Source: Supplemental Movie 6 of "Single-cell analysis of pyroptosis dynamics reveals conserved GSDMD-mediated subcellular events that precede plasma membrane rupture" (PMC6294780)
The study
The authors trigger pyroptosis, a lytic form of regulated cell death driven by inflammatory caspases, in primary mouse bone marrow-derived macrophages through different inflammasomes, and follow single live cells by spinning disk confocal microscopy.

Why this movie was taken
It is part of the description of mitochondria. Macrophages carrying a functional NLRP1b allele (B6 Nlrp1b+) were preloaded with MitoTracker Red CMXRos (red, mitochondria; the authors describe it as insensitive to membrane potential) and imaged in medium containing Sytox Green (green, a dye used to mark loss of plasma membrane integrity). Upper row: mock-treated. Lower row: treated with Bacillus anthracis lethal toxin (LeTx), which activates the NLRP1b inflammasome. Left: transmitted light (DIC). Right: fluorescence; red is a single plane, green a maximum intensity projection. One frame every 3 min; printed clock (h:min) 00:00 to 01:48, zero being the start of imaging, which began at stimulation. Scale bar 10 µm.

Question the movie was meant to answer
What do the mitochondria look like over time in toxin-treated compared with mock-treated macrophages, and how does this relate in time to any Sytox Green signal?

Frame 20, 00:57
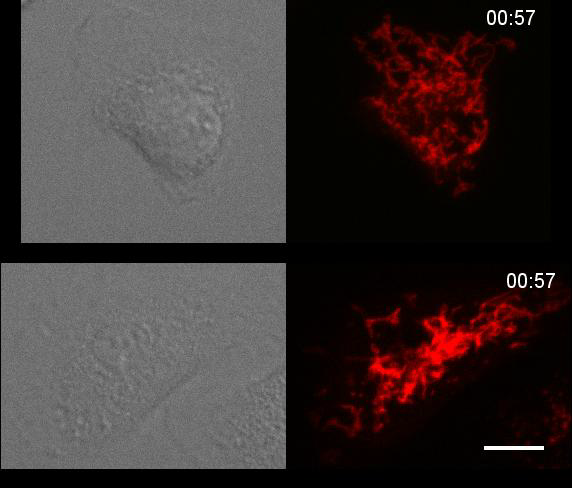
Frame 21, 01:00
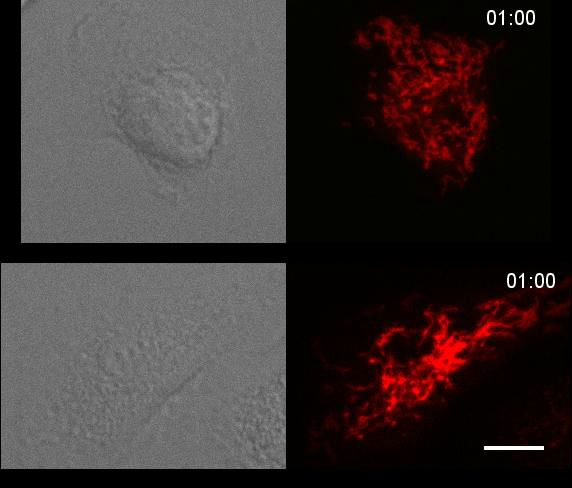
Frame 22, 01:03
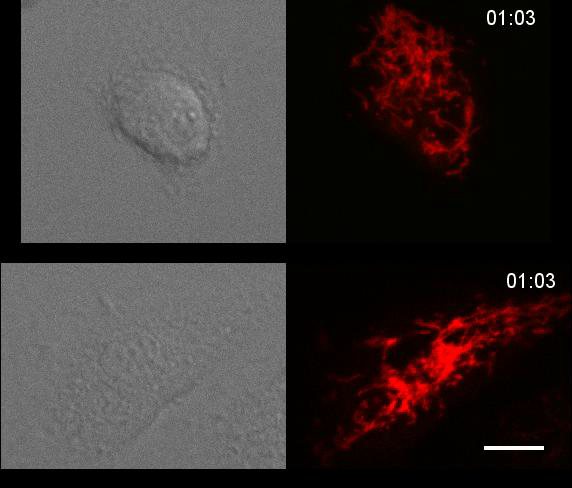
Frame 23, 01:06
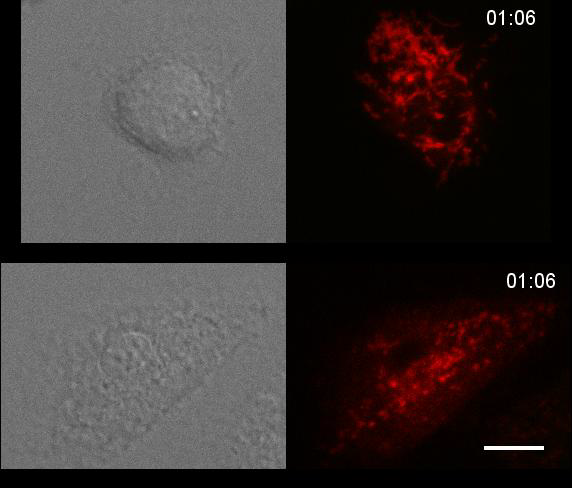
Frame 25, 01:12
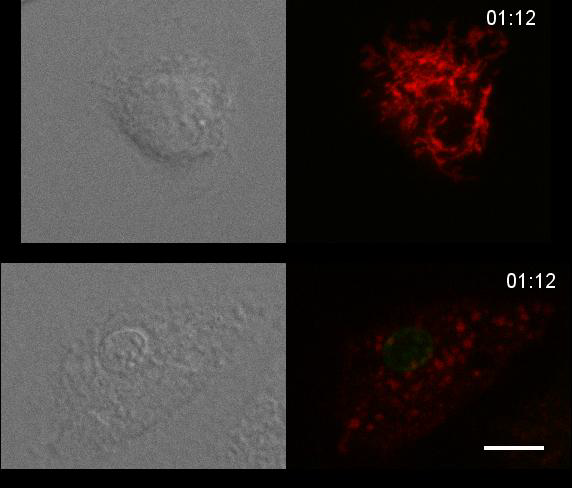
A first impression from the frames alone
Switch-like collapse of the mitochondrial network one frame before detectable Sytox. The toxin-treated macrophage has a joined tubular network at 01:03. It has short pieces and dots at 01:06, and only separate round bodies at 01:09, when Sytox is first faintly visible in the nucleus. Nothing in the preceding hour progresses toward this, since earlier apparent fragmentation always reversed and also occurred in the mock cell. Breakup of a whole network in 3 min or less is fast for ordinary stepwise fission. A cell-wide trigger such as calcium or ion entry through early gasdermin D pores, or direct action on mitochondria, is more likely (inference). The mitochondria therefore act as an earlier alarm than Sytox, although order is not cause.

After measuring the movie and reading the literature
Mitochondria break up just before membrane dye appears
In one toxin-treated macrophage the mitochondrial network breaks into dots within about three minutes, one frame before a membrane-damage dye is detectable in the nucleus, as the source paper already reports and appears to show with this same cell.

When a macrophage dies by pyroptosis, its membrane eventually admits dyes that stain the nucleus. The first reader saw the mitochondria of this toxin-treated cell fall apart suddenly, one frame earlier.

What cannot be tested comes first. One fully visible cell was filmed every three minutes in a single red plane. No movie shows calcium or gasdermin together with mitochondria, and Drp1 fission was not blocked. The cause stays inferred.

The event is real in that one cell. A joined network at 01:03 becomes dots in a red haze at 01:06 and separate round bodies at 01:09. Brightness falls by half while the mock cell is steady. Object length falls from 25 to 16 to 13 pixels and stays low. Against this, the 01:06 shape values overlap occasional intact frames, and the number of objects does not rise. Escaping dye may therefore exaggerate the breakup. The partly visible neighbour fades over twenty minutes instead.

Sytox is undetectable at 01:06 and clear at 01:09, but its rise extrapolates back to 65-66 min, within the same interval as the breakup. The transmitted-light picture changes in that frame too. 'Mitochondria first' is thus an order of detection; one cell-wide event fits as well.

Elsewhere only membrane potential can be followed. By eye it is lost before Sytox in 3 of 3 cells. A more sensitive measure keeps this order clearly in 2 of 3; in Movie 8 faint Sytox may already be present in the collapse frame. The loss takes one frame, two to three frames, and about 18 min, so switch-like behaviour is not general. In the paper's single-cell plot, about 8-9 of 28 cells by my reading still hold much of their potential when Sytox appears.

The best explanation is close to the authors' own: gasdermin D-driven ion entry and swelling, then mitochondrial failure and dye entry within minutes. Volume and calcium rise before dye entry, gasdermin D loss protects mitochondria after LPS transfection, and Bcl2 does not. Direct gasdermin action on mitochondria remains equally possible.

The source paper reports the finding in words, and Fig. 3a appears to show this very cell, broken at -6 min. The nearest outside paper, opened, found potential falling within a minute after entry of a smaller dye, which weakens the early-alarm idea. What is left as new is small: in one cell, breakup of shape coincides, at this frame rate, with a cell-wide change.

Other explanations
1. Ion/calcium swelling or permeability transition versus direct gasdermin pores in mitochondria: about equal, inseparable here. Ions: Fluo4 and volume rise first. Direct: gasdermin D N-fragment can permeabilise mitochondria. Bax/Bak: unlikely, Bcl2 overexpression does not change TMRM kinetics (Suppl. Fig. 4e).
2. CMXRos release exaggerates the breakup (about 20% as main cause, likely contributor): haze and dimming support it, and object number did not rise. CMXRos uptake is normally potential-dependent (established knowledge), so the authors' 'insensitive' label is doubtful. Against: well-defined round bodies persist.
3. Focus or height change in the single red plane (about 5-10%): DIC changes and cells swell; against, dots are sharp and the mock row is steady.
4. Ordinary Drp1 fission (about 5-10%): no progression beforehand, but 3 min does not exclude rapid calcium-triggered fission.
5. Bleaching, gain or splicing (<3%): mock 24.6/23.8/26.4 over frames 22-24. The mock row does have an unexplained drop at frame 3 (36 to 17), far from the event.

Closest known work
PMC6294780 (source, opened): same cell, order and proposed trigger; leaves only the explicit 3-min limit and the same-frame DIC change.
Nearest outside paper: PMC5682879 (DiPeso 2017, opened by passages): single mouse macrophages with RodTox; TMRM starts falling within one minute of Sytox Blue influx, with movement arrest and swelling, before lysis; Gsdmd-/- cells keep TMRM. Same: mitochondrial failure tied to gasdermin D permeability. Differs: smaller dye, dye entry first, potential rather than shape.
PMC6459836 (opened by passages): gasdermin D/E N-fragments permeabilise mitochondria; no such timing in the passages read.
PMC12631165 (review, opened by passages): gasdermins at mitochondria cause potential loss and network fragmentation.
PMC9943860 (opened, search words gave no match): title reports gasdermin A preference for mitochondria.
PMC10205182 (abstract only): gasdermin D fragments mitochondria in yeast.

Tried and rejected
- Object number, largest-object fraction and median area: did not show fragmentation; reported as against.
- Frame-to-frame correlation of blurred red stays 0.84-0.86 across the event: insensitive to breakup, it only argues against a jump in position.
- Mean green in the nuclear box: biased by red-correlated compression noise, replaced by a corrected residual. In Movie 8 the residual at 111 min extrapolates below the fitted red range, so z 5 is weak.
- Movie 17 EtBr/Sytox: Sytox timing unreadable by my colour split; the paper's text is used.
- Neighbour: cut off, not counted as a second example, but it does not support a switch.

